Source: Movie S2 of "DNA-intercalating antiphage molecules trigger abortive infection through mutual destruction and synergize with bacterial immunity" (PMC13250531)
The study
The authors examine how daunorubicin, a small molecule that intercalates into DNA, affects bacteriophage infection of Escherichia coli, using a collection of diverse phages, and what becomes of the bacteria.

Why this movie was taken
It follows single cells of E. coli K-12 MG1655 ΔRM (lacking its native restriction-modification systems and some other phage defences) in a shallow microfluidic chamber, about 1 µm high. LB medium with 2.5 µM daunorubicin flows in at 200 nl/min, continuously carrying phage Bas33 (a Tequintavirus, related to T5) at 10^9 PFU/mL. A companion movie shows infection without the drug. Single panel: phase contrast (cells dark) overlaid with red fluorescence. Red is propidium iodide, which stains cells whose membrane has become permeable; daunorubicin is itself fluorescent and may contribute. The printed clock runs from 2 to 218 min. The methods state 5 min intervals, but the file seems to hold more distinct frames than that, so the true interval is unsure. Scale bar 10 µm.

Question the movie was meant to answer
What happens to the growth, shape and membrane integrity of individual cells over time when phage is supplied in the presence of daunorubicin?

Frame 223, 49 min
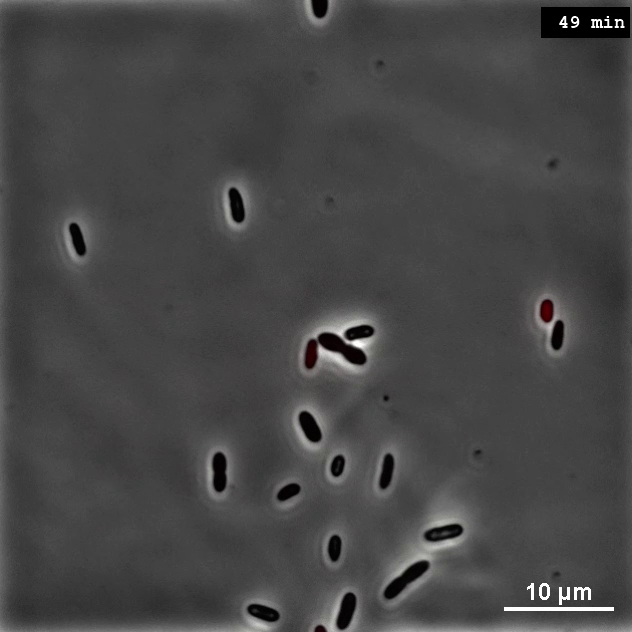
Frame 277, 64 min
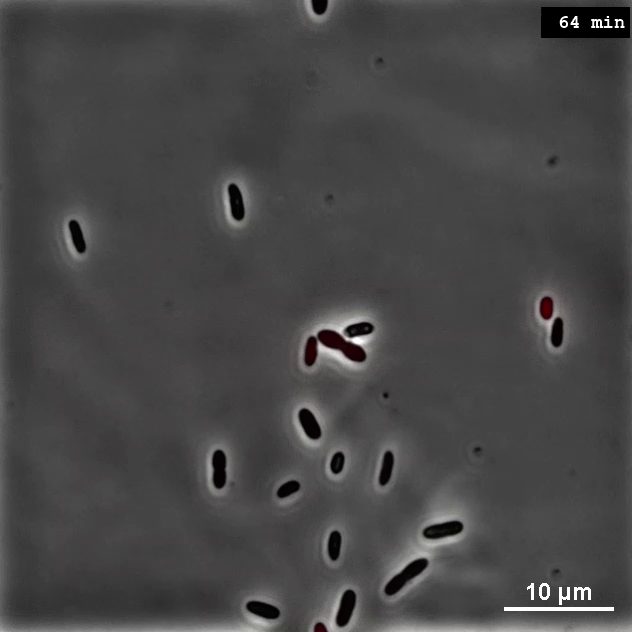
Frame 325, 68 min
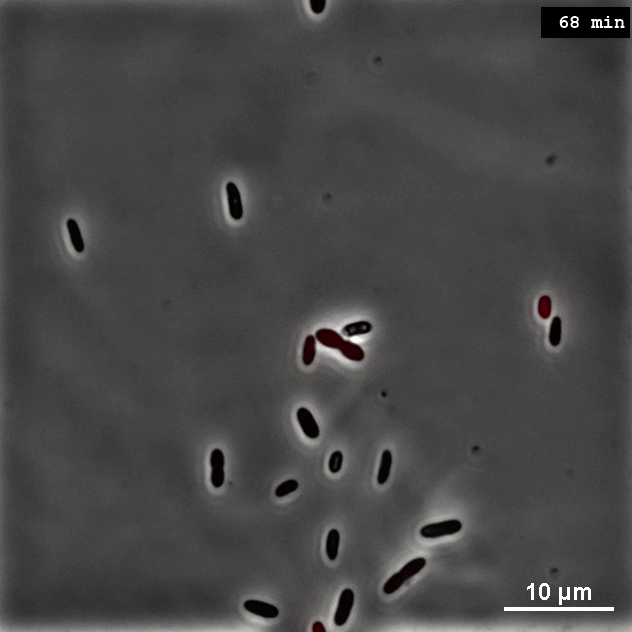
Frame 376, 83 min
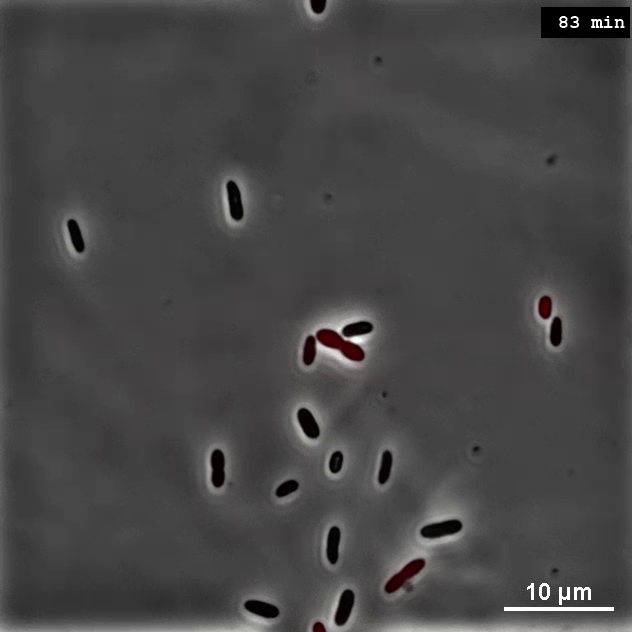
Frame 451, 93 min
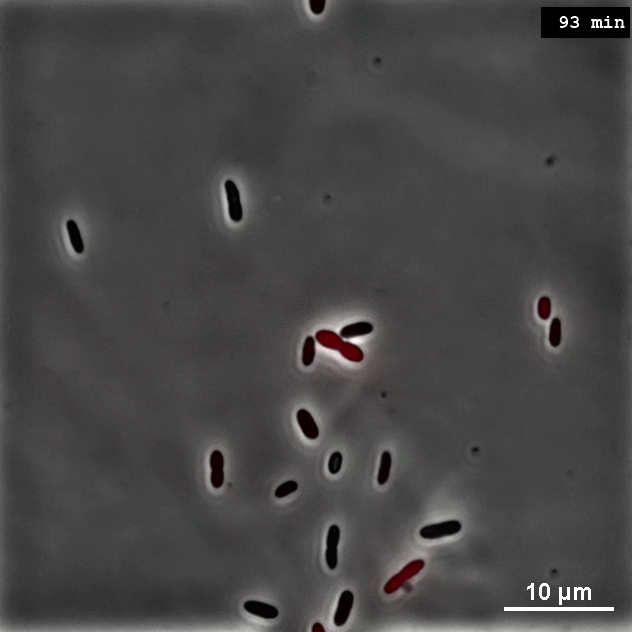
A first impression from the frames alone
A pale-interior cell stays unstained throughout, then turns uniformly dense at about 193-198 min and looks slightly larger. Seen: this cell has a pale core for about 2.5 h, then becomes uniformly dark between 188 and 198 min. It shows no obvious propidium iodide signal even at 218 min, when almost every neighbour is stained, and by eye it ends somewhat longer and wider than at the start. This contradicts my note 20, which said only the upper daughter still excluded dye. Established knowledge: dormant or starved E. coli can have altered cytoplasmic density, resume growth late, and often support phage poorly. Inference: it may be a late-waking cell that escaped both drug and phage through dormancy, so a true survivor. Alternatively a tilted or over-dense cell simply lay down or changed its phase shift.

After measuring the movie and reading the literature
A late-darkening bacterium, not a proven survivor
One pale, dye-free bacterium sat almost unchanged for three hours under phage and drug, then darkened and swelled slightly; four of the five neighbours that had darkened earlier took up the death dye 70-90 minutes later and the fifth burst, so the movie stops too soon to call this cell a survivor.

The tests that would settle this cell's fate cannot be run here: no frames after 218 min, no drug-only chip movie, no reporter of phage entry or metabolism, and no z-stack. Waking and survival are inferences.

The observation holds for the one cell. Its brightest interior value stays at 32-66 until 183 min, drops from 48 to 22 between 188 and 193 min, and reaches about 4 by 213 min. Nothing else in focus measures shifts then. The apparent onset at 44 min is largely a refocus of the whole field. The outline grows 9% from 188 to 213 min, then shrinks 4-5% at the last time point while a control cell holds steady. Its red signal is no higher than in other unstained cells.

Its neighbours give the best clue. Five other cells began pale, one only weakly, and 5 of 5 darkened earlier. Four of the five did not divide: they darkened at about 33, 53, 68 and 83-88 min and took up dye at 123, 143, 143 and 158 min. The fifth grew, constricted and burst at 118 min. None is known to have survived. The target was filmed for only 25 min after darkening, less than the 70-90 min those four took to stain. Its clean appearance is therefore no evidence of survival.

Several measurements limit this reading. The delay changes with the dye cut-off and was shorter in later darkeners, so there is no fixed clock. Six cells dark from the start also stained, at 73-123 min. One dark cell never stained, and one upper cell grew and divided unstained. Part of the neighbours' swelling is the focus step. The no-drug movie had no isolated pale cell at 11 min, so paleness might come from the drug or the loading rather than from dormancy. Tilt of this short cell is not excluded, though rods lying flat show the same darkening.

The paper shows this field (Fig. 2C) and plots dye traces that stay near zero (Fig. 2D, S2E), but only mean area, and my key-word searches found no comment on pale or late-darkening cells. The nearest work I opened, on phages hibernating in dormant hosts, states that such hosts die at latest on resuscitation; staggered exit from stationary phase is also established.

What is left as new is narrow: in one field under phage and daunorubicin, pale cells darken at scattered times, and 4 of 5 earlier ones later became dye-permeable. It is a modest new case of a known kind.

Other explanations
1. True survivor resuming stable growth: about 12%. For: no dye, +9% area, and 1 other lineage in this field did grow and divide unstained. Against: slow rise (doubling near 200 min by calculation, against about 50 min in the neighbour that grew), final 4-5% shrinkage, and 0 of 5 earlier darkening cells known to survive. Not excluded. 
2. Tilt, lying down or focus: about 13%. For: the 44-min onset is partly focus; the final shortening (25.1 to 24.1 px) could be tilt. Against: no field-wide focus change at 188-193 min; outline grows over five time points; rods already lying flat make the same change. A z-stack would be needed. 
3. Loss of an inclusion or of shrunken cytoplasm, without metabolic waking: about 10%. Explains the darkening; explains the growth less well. May also be the physical basis of the main reading. 
4. Swelling as the first step of drug- or phage-caused death rather than waking: about 5%. Three neighbours shrank slowly after their peak and then stained, which fits; darkening rather than paling fits less well. The dark but unstained cells speak against it as a rule.

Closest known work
Nearest: PMC10761892 (opened by passages; Maffei 2024): most phages adsorb to deep-dormant cells and hibernate until the host wakes; such cells 'will certainly die at latest upon resuscitation'. Same: dormancy would delay death. Differs: bulk cultures, no intercalator, no phase density. 
PMC5014867 (opened by passages): T4 waits in stationary-phase E. coli until nutrients return. Differs: bulk, T4. 
PMC4822139 (opened by passages): staggered exit from stationary phase, late wakers stress-resilient. Differs: no phage or drug. 
PMC12706056 (opened by passages): cytoplasm rearranged around glycogen; membrane retraction after water loss. A possible basis for a pale core, not a match. 
Source paper PMC13250531: as above. 
Left as new: only the observation that, in one field under phage plus daunorubicin, pale cells darken at staggered times and 4 of 5 of the earlier ones later take up dye. Searches 19-21, 23-26, 30, 31 returned no such report.

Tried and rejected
A fixed waking-to-death clock: dropped, because the delay shortens in later darkeners and moves with the cut-off. 'Swelling 14-21% in three neighbours': narrowed, because the focus step contributes. Whole-field drift correlation: erratic, replaced by tracking each cell. Raw red minus green as dye: even unstained cells show 5-7 units at the end, so unstained cells were the reference. Upper dividing cell's late areas: segmentation failed, not used. Central-cluster cell: its area was unreliable before about 88 min, so a box on its free half and direct images were used for timing. Pale-core onset at 44 min as biology: mostly focus. Repeated frames as the cause: rejected.

